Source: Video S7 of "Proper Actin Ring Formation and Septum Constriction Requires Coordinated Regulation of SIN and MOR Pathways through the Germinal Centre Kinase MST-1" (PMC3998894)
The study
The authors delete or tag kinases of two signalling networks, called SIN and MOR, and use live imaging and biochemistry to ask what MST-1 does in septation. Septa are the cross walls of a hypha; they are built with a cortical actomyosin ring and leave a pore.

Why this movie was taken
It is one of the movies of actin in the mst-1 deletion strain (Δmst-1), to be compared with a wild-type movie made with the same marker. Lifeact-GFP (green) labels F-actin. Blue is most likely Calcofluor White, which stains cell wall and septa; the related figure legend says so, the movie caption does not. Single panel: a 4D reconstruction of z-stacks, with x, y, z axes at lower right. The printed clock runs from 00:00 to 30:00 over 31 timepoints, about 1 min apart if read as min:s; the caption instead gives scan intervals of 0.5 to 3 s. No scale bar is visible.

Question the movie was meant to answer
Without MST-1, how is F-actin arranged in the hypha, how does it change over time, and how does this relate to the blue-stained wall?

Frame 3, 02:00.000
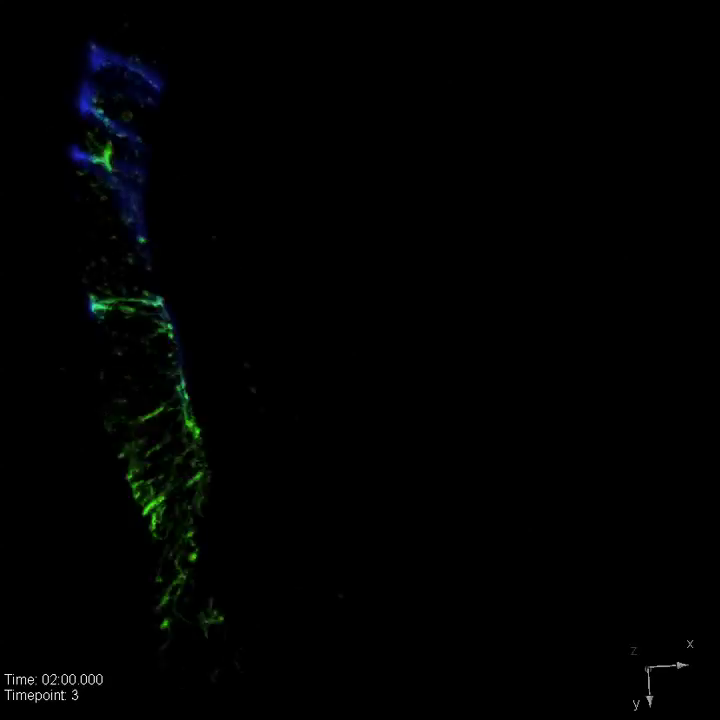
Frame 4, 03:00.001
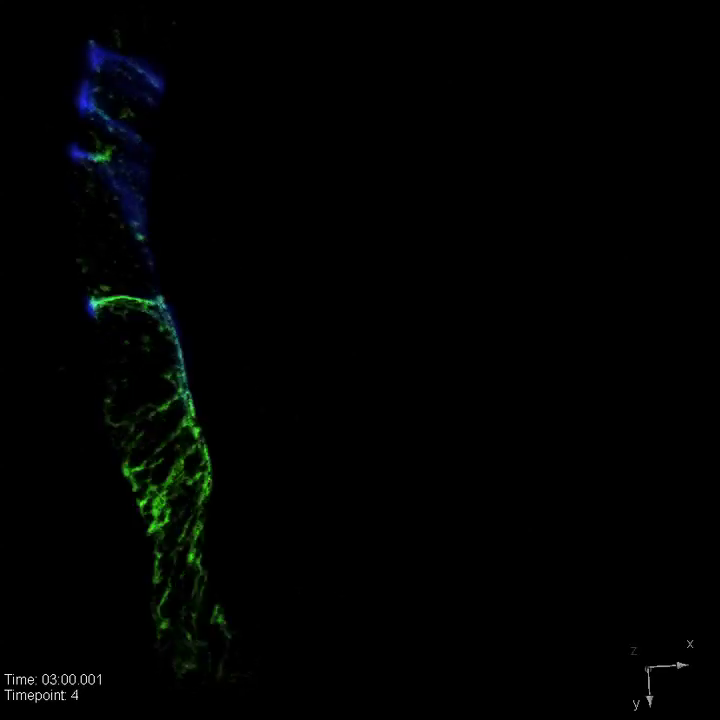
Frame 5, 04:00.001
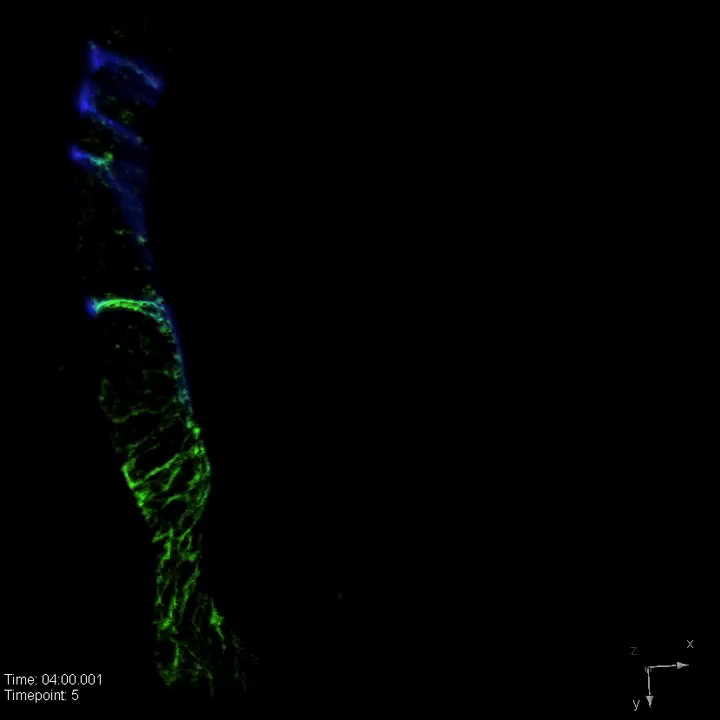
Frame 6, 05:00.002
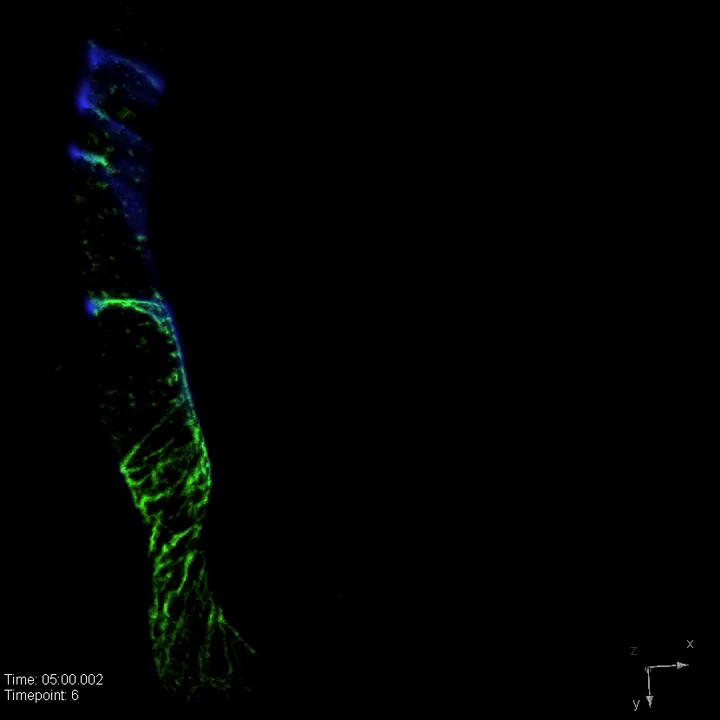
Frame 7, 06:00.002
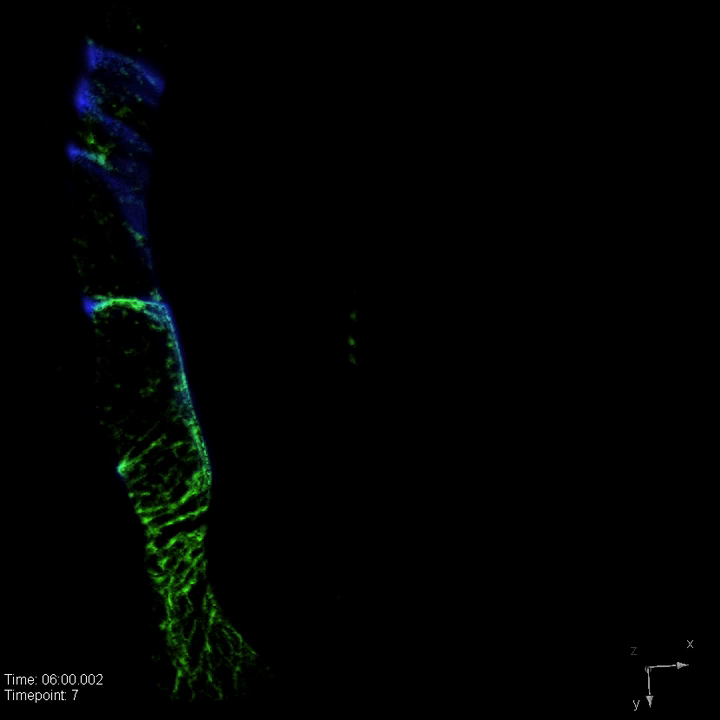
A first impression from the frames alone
All three septa share the same left-right polarity: stain starts as a point on one edge, and actin later leaves that same edge first. Seen in frames: each septum has a compact Calcofluor anchor on the unlinked edge and an extended stained wall on the opposite edge. Bright Lifeact withdraws from the anchor edge at septum 1 (from about frame 12), septum 2 (frames 21-23) and slightly at septum 3 (frames 20-31). Inference: where wall starts earliest, ingrowth may also start earliest, so off-centre closure could be set by the initial asymmetry rather than by faulty contraction. A simple symmetric helix would not obviously put every anchor on the same side, so this repeat favours a cortical asymmetry. The branch emerges on the linked side, which may be relevant.

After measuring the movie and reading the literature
Cross walls in a mutant fungus close lopsidedly
In one hypha lacking the kinase MST-1, one of three new cross walls clearly loses its actin from the left side first, but the other two do not clearly repeat this, so a shared left-right rule is not shown.

The decisive tests, cross-sections of each septum and pore position, cannot be run on this fixed projection, and the tests that could be run do not support a shared polarity.

Without MST-1, this hypha builds three cross walls joined by stained wall and actin along its right side. All three have a compact blue spot on the left and a linked edge on the right (3 of 3). The reader proposed that wall starts at the spot and actin later leaves that side first.

Stain timing is ambiguous. First appearance leads on the left by 0-3 frames in septum 1 and is nearly simultaneous in septa 2 and 3. Time to half-final brightness is left-first in 3 of 3, in the reader's favour, but the right ends much brighter, which biases this measure.

Actin retreat is left-first robustly in 1 of 3. Across 16 measurement settings, septum 1 retreats from the left in 16, septum 2 in 8, septum 3 in 6. In septum 1 the left intensity halves at frame 11 and the right at 26. Septum 2 loses more intensity on the left (for the reader), but its right gap opens first; side-wall cables confuse that edge.

Video S4, formin in the same mutant, has four septa in one hypha. One retreats strongly from the left, two more from the right, one is nearly central. So side is not constant there. In Video S3 an open ring drifts toward its gap; the one wild-type ring with stain closes centrally by eye.

I considered whether the end joined to a side-wall strand stays put. It fits 3 of 7 scored mutant septa (septum 1, Sc, weakly Sd); 2 are undecided and 2 speak against it, since Sa and Sb are linked on the right yet are not held there. I therefore keep it only as a weak idea.

Seen: geometry, and one-sided retreat in septum 1 and Sc. Untested: cause, cortical cue, branch or curvature effects. Three septa on one structure are not three independent events.

The source paper already reports open rings, acentric constriction (38 of 47 BNI-1 events), misplaced pores and spirals, and prints this movie as Fig 3D. Supplementary Figs S3 and S4 show other experiments. The nearest outside case opened is the unilateral furrow of the C. elegans zygote. What is left as new is small: side and timing of retreat in single septa.

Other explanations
(1) First-stained sector sets the offset (the reader's view), about 15%. For: S1; half-final stain is left-first in 3 of 3; S2 left intensity decays more; in S4-Sc the left is already off the wall at frame 1 (0.08 vs 0). Sb also leads at the left at frame 1. Against: actin edge retreat is left-first robustly in 1 of 3; first crossing nearly simultaneous in S2 and S3; Sb ends nearly central despite its left lead.
(2) Projection of tilted rings, side-wall cable loss and fading, about 15% for S1, more for S2-S3. For: fixed view, green nearly halves. Against: S1's left and right decay 15 frames apart in the same frames; S4, apparently an optical section, shows the same in Sc.
(3) Cortical cue, curvature or branch side sets the anchors. Not testable: three septa on one structure in one hypha are one case. S4 sides vary within one hypha.
(4) Linked end stays put: see best explanation; 3 fit, 2 against, 2 undecided of 7.

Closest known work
Nearest: PMC3998894 (opened): same movie; open/asymmetric rings, acentric constriction, misplaced pores. Left as new: only the side and timing of retreat, robust in 1 of 3 septa. 
PMC4011870 (opened in passages): wild-type Neurospora; helicoidal cables compact unevenly along the axis; no off-centre closure in the passages read. 
PMC12013513 (opened in passages): C. elegans zygote, leading and lagging edges of a unilateral furrow; same kind of closure, different organism, no wall strand. 
PMC12916326 and PMC4489101: seen in search only; unilateral cytokinesis by partial arcs, and ring anchorage in fission yeast.

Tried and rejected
Shared actin polarity: 16/16, 8/16 and 6/16 settings left-first for S1, S2, S3. Strand-linkage as a general rule: my first draft called Sa near central and missed its right-side membrane link; separated rows and a zoom count Sa and Sb against the rule. Half-final stain timing (left-first 3 of 3) is not taken as proof because of the brighter right end. Blue minimum gave no reliable pore. Automatic tracking of wild-type S2 failed in late frames, so central closure is by eye. Late Sa/Sb values after GFP fades are noise. S6 actin is heavier on one side but the focal plane changes.

